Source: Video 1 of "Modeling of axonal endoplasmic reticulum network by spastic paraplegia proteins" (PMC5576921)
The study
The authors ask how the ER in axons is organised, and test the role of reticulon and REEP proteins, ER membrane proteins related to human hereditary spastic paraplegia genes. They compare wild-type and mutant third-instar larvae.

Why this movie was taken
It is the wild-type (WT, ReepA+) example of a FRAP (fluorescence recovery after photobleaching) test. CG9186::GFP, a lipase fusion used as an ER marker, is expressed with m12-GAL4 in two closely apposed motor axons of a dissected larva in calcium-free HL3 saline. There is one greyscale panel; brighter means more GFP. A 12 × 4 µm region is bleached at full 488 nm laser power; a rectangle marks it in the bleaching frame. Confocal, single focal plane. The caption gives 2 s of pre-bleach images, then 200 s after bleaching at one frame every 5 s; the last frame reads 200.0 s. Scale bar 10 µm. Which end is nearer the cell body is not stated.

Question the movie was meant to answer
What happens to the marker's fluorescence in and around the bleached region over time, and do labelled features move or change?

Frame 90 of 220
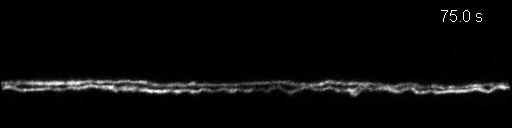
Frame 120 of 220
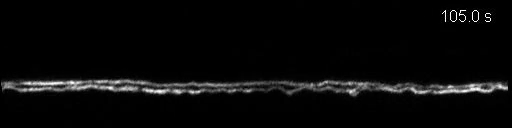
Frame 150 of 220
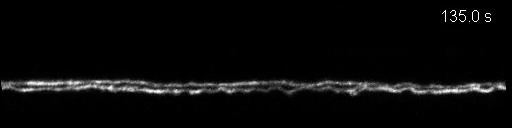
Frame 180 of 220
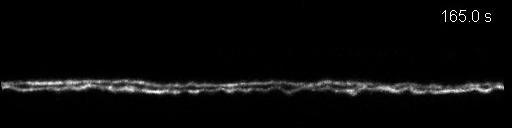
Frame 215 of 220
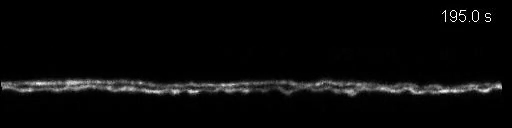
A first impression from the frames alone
Refilling stops at a lasting step inside the wavier axon's segment, as if marker cannot easily pass one site. Frames: two bright patches on the side away from the V-bend refill. Just beyond the second, the label drops over roughly a micrometre and stays low to the end (clear at about 160-165 s and 180-200 s). The third patch, bright before bleaching, never regains comparable brightness. Knowledge: free diffusion through a uniform membrane should soften such a step over two minutes. Inference: a constriction, a sparse single-tubule link or a real ER discontinuity may sit inside the segment. This differs from general slow recovery because the drop stays in one place. The stronger original label at the patches could exaggerate the step.

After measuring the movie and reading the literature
A poorly connected stretch in wild-type axonal ER
In one of the two normal fly nerve fibres in this recording, a bleached stretch of endoplasmic reticulum refills to only about a third of its starting brightness while the unbleached stretch beside it also drains and stays low, as if about 13 micrometres of the membrane network were weakly connected to the rest.

The axonal ER is thought to be one continuous membrane, and this recording is the authors' example of a bleached wild-type stretch refilling from both ends. The first reader saw refilling stop at a step in the wavier axon. What follows concerns that one axon, 1 of 2 in the only wild-type FRAP movie. The decisive tests, FLIP, volumetric imaging and EM of the stretch, cannot be run here.

The step is in the pixels, but its sharpness is mostly old: before bleaching, label already fell about twofold into a dim neck there. After drift correction and division by the pre-bleach profile it becomes a ramp about 4 µm wide, from roughly 0.8 to 0.3 of the starting signal, centred 1-2 µm nearer the cell body (proximal is left in Figure 5A). The third patch does recover poorly: 0.27, against 0.74 and 0.42 for the first two.

The stronger evidence lies outside the box. Unbleached ER up to about 6 µm distal of the rectangle loses about half its label within a minute and stays low, whereas ER just past x 328 px stays near its starting level. That border keeps its place within about 2 px from 50 to 190 s. The adjacent axon is spared there, and the border survives in the sum of both axons, so general dimming or a mix-up of axons does not explain it. Uniform diffusion predicts about 0.61 in the trough; 0.30-0.34 is observed. Poor-exchange sites at 328 and 240-244 px cut the misfit from 0.152 to 0.092.

Several measurements go the other way. A barrier fit also slightly improves the neighbouring axon, and no noise simulation was made. Moving ER in that neighbour produces a late drop near the proximal site. The stretch loses a quarter of its signal early with no clear destination, and its ratio is uneven inside. Focus change in this single plane cannot be excluded.

My reading is that the distal border marks a site of poor exchange (about 60%) and that both ends are weakly linked (about 45%). The structure behind it is untested. In mutant movie 2 the known gap blocks refilling, as it should; a further distal step there was not checked.

The paper's text says no barrier, its kymograph follows the other axon for 100 s, and its curves carry no position. Yet its EM finds short ER breaks in about 10% of wild-type axons, so a hidden break would not be surprising. Uneven exchange through poorly connected ER is known in cultured cells. I call it a new case of a known kind.

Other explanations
1. Pre-existing label pattern: explains most of the RAW one-micrometre drop (pre-bleach already falls 2.2-fold there). Does not explain the ratio ramp, low plateau or distal depletion.
2. Uniform diffusion: predicts about 0.61 in the trough and soft sides. Insufficient.
3. ER movement instead of a barrier: in the upper axon a bright front advances from about x 195 to 260 and the ratio exceeds 1; that axon also has a late drop at x 262. Could make the lower axon's proximal ramp (about 30% for that site). For the distal site, ER sliding distally would raise x 332-358, which stays at 1.05 or less; proximal sliding is not excluded.
4. Focus or tilt: fitted width unchanged to 165 s, then grows in all regions in the last 35 s; neighbour spared. Could contribute to the unexplained signal loss; not excluded with one plane, about 15%.
5. Axon crossing near x 305-335: the SUM of both axons still steps from about 0.55 to 0.9-1.0, so a swap of identity does not remove it. Unmixing there is less certain.
6. Immobile marker in the box: cannot drain ER outside the box, though it could keep part of the box low.

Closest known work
Nearest, opened: PMC5576921 (source). Same: barriers to marker exchange in fly motor-axon ER, at visible gaps in mutants; short EM gaps in WT. Left as new: a candidate site of poor exchange in WT without a visible gap, in a recording described as barrier-free.
PMC10432226 (opened): photoactivated ER membrane proteins spread nonuniformly in COS7 cells, poorly connected regions receiving less. Same principle; not axons, no stationary border.
PMC10072275 (opened): occasional apparent ER gaps at WT and Rtnl1 type Is terminals. Label only; terminals.
PMC2668765 (abstract only): FRAP shows continuous ER in resting hippocampal soma and dendrites, reversible fission after NMDA receptor stimulation.
From memory, not found by search: local ER complexity confining cargo in dendrites; a lead only.

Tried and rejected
Raw step at x 252 as the barrier site: rejected, since the pre-bleach profile has the same neck and the fit prefers 240-244. Barrier fit as a stand-alone test: rejected, as the upper axon improves too. Mass balance of the stretch: does not close (0.53 to 0.40); counts against a clean sealed compartment. 'Well mixed inside': dropped, because the ratio within the stretch ranges from 0.27 to 0.46. Movie 2 lower axon at 0 s inside the box: spoiled by the drawn rectangle, ignored. Movie 2 close-up cropped wrongly, unusable. Not run: noise-simulation null for the barrier fit; profiles of movies 3 and 4.

